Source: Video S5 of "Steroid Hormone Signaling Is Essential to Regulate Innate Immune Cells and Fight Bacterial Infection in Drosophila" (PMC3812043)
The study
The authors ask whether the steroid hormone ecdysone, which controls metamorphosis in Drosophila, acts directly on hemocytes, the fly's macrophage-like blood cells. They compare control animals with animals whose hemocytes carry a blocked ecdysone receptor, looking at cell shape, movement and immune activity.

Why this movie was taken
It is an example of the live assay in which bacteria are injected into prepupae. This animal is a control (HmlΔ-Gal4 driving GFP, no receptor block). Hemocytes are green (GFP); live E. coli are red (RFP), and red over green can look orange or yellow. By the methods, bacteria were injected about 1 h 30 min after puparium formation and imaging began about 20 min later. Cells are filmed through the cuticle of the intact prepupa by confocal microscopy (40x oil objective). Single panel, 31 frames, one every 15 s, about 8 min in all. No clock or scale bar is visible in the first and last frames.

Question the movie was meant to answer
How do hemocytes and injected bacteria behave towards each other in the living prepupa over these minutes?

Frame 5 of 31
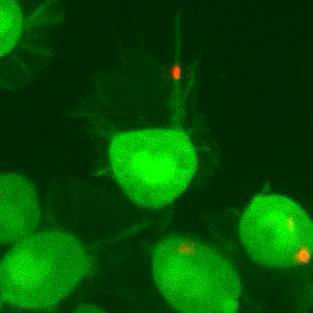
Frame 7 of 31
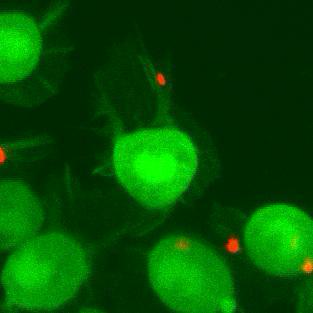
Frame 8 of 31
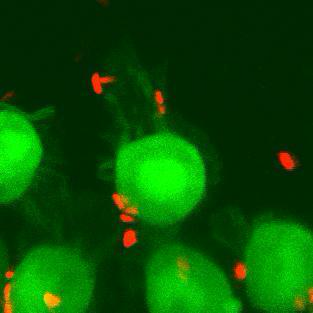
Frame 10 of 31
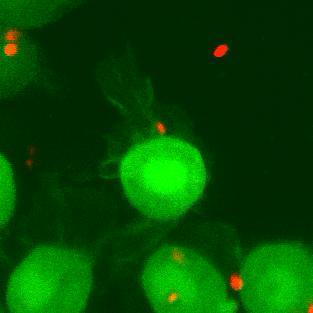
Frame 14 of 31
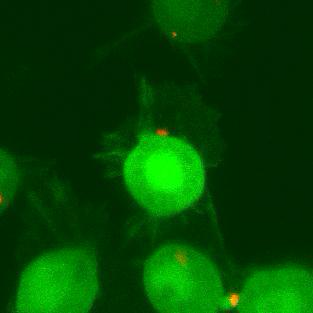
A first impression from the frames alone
The bacterium is bound and hauled in quickly, then waits on the rim before the cell edge appears to advance over it. One E. coli is on the process by frame 4 and reaches the thick cell body by about frame 11. It sits on or just inside the rim until about frame 22, then becomes increasingly covered by GFP up to frame 31. In the last minutes the cytoplasmic edge seems to move outward past the bacterium at least as much as the bacterium moves inward. Binding and transport therefore look separate from a slow wrapping step. The cause is a guess: too few receptors engaged, waiting for a favourable orientation, or protrusive actin being used elsewhere. Following the same bacterium throughout is an assumption, and this is one event.

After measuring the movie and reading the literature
Bacterium reeled in fast, then pauses before entry
In the one capture that could be followed, a fly blood cell reeled a bacterium in along a thin arm within about two minutes, held it at its edge for about two more, and then took it in; whether the bacterium sank or the cell rose around it depends partly on how movement is measured.

First, what counts against a strong reading. This is 1 of 1 followable captures. The tests that would decide the mode of entry (raw stacks, membrane marker, quenchable bacteria, blocked cells) cannot be run here, and the measurements available do not agree fully on how entry happens.

What is seen is a sequence. A bacterium on a long process at frame 4 is reeled in at nearly 10 px per frame and reaches the cell body by frame 10-11. It then stops: from frame 14 to 21, 105 s, there is no net inward movement measured from the nucleus, the far cell edge, a circle fitted to the rest of the outline, or registration of the cell body (4 of 4). Then its depth within the body outline changes from -2 to about +6 px between frames 21 and 24, roughly 45 s, and levels off. So the first reader's pause is real, but covering is more a step than a slow wrap.

How it enters is less certain. Between frames 18-21 and 24-26 all four references have the bacterium moving in by 5-8 px, with the edge above it changing by -2.6 to +1.5. But if the start of the pause is the baseline, the circle fit gives the edge the larger share (+4.2 against -2.6 px) and the far-edge measure splits it about evenly; at frames 22-23 the far-edge measure shows edge advance only. In the last minutes, where the first reader saw the edge overtaking the bacterium, the gap changes by less than 1 px. A bulge does advance 45-60 degrees to the left and may have given that impression.

Limits: the view is apparently a flattened stack; the body shifts and spreads during entry; thin lamella may have closed earlier; frame 8 is a weak identity link. Two other rim contacts show neither arrival nor entry.

The paper shows the endpoint: Figure S8 has the bacterium within the cell at the last time point. Video S6, captioned time 17, matches frame 21. Figure 5H-I already count attachment and internalization separately. I found no report of the pause or its timing.

Elsewhere, filopodial holding of E. coli before a distinct uptake step, filopodial drawing-in by fly macrophages, and sinking versus cup entry are established. What remains new is the timing in one cell. The proposed causes, receptor number, orientation and actin competition, are untested; the compact rod at frames 19-23 is one coincidence.

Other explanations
1) The cell edge advances over the bacterium (first reader). Not seen in the last minutes (gap change under 1 px), but over f14-26 not excluded: 2 of 4 references give it about half or more of the gap. Probability 0.3 as main contribution.
2) Earlier closure by thin lamella, with later movement only a change of position or cell shape in a flattened view. For: low-threshold gap already 6-8 px at f18-21, body shift and spread at f21-23. Against: nothing that dates closure. Probability 0.4; compatible with either mode.
3) Bacterium above or below the cell at the end: Figure S8 argues against; 0.07.
4) Swapped bacterium, chiefly at f8: positions continuous (88, 75, 58 px), but two red pieces at f8; 0.1.
5) Rod orientation gates entry: compact at f19-23, one coincidence that could be tilt or partial cover; 0.15.

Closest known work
Nearest opened: PMC3791455, Moller 2013: macrophage filopodia hold E. coli, then a lamellipodium goes under it and a cup internalizes it; contacts can last many minutes. Same: filopodial holding precedes a distinct uptake step. Differs: mouse cell line, surface-bound bacteria, no inward haul.
PMC7262594 (opened), Davidson and Wood 2020: fly embryonic macrophages draw corpse material in along filopods or envelop it with lamellipods. Differs: corpses, no rim pause in the passages read.
PMC7948798 (opened), Walbaum 2021: rapid 2-3 min cups, also starting at filopodia, versus 10-25 min sinking. Differs: mouse cells, opsonized red cells.
PMC8301104 (opened): review, filopodia pull or immobilize pathogens before a second uptake structure acts; cites Kress 2007, Vonna 2007, Flannagan 2010, which I did not open.
Stalled-cup and two-stage engulfment papers are recalled only; guessed ids were unavailable (checks including Flannagan).
Left as new: only the timing of haul, pause and entry for one live bacterium in one prepupal fly hemocyte.

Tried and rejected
Neighbour registration for drift: pinned by edges, unusable. Body-mask centroid: fails when the neighbour merges at f23, 28, 30, 31. Red intensity as a clock: falls from f4, before entry, and another cell's red fades too. GFP overlay as closure: equals body GFP at that radius. My first draft's claim that entry is by sinking and not by edge advance: narrowed after circle-fit and registration tests gave baseline- and reference-dependent answers. Rim dwell as a repeat in other cells: neither other contact has a seen arrival or entry.

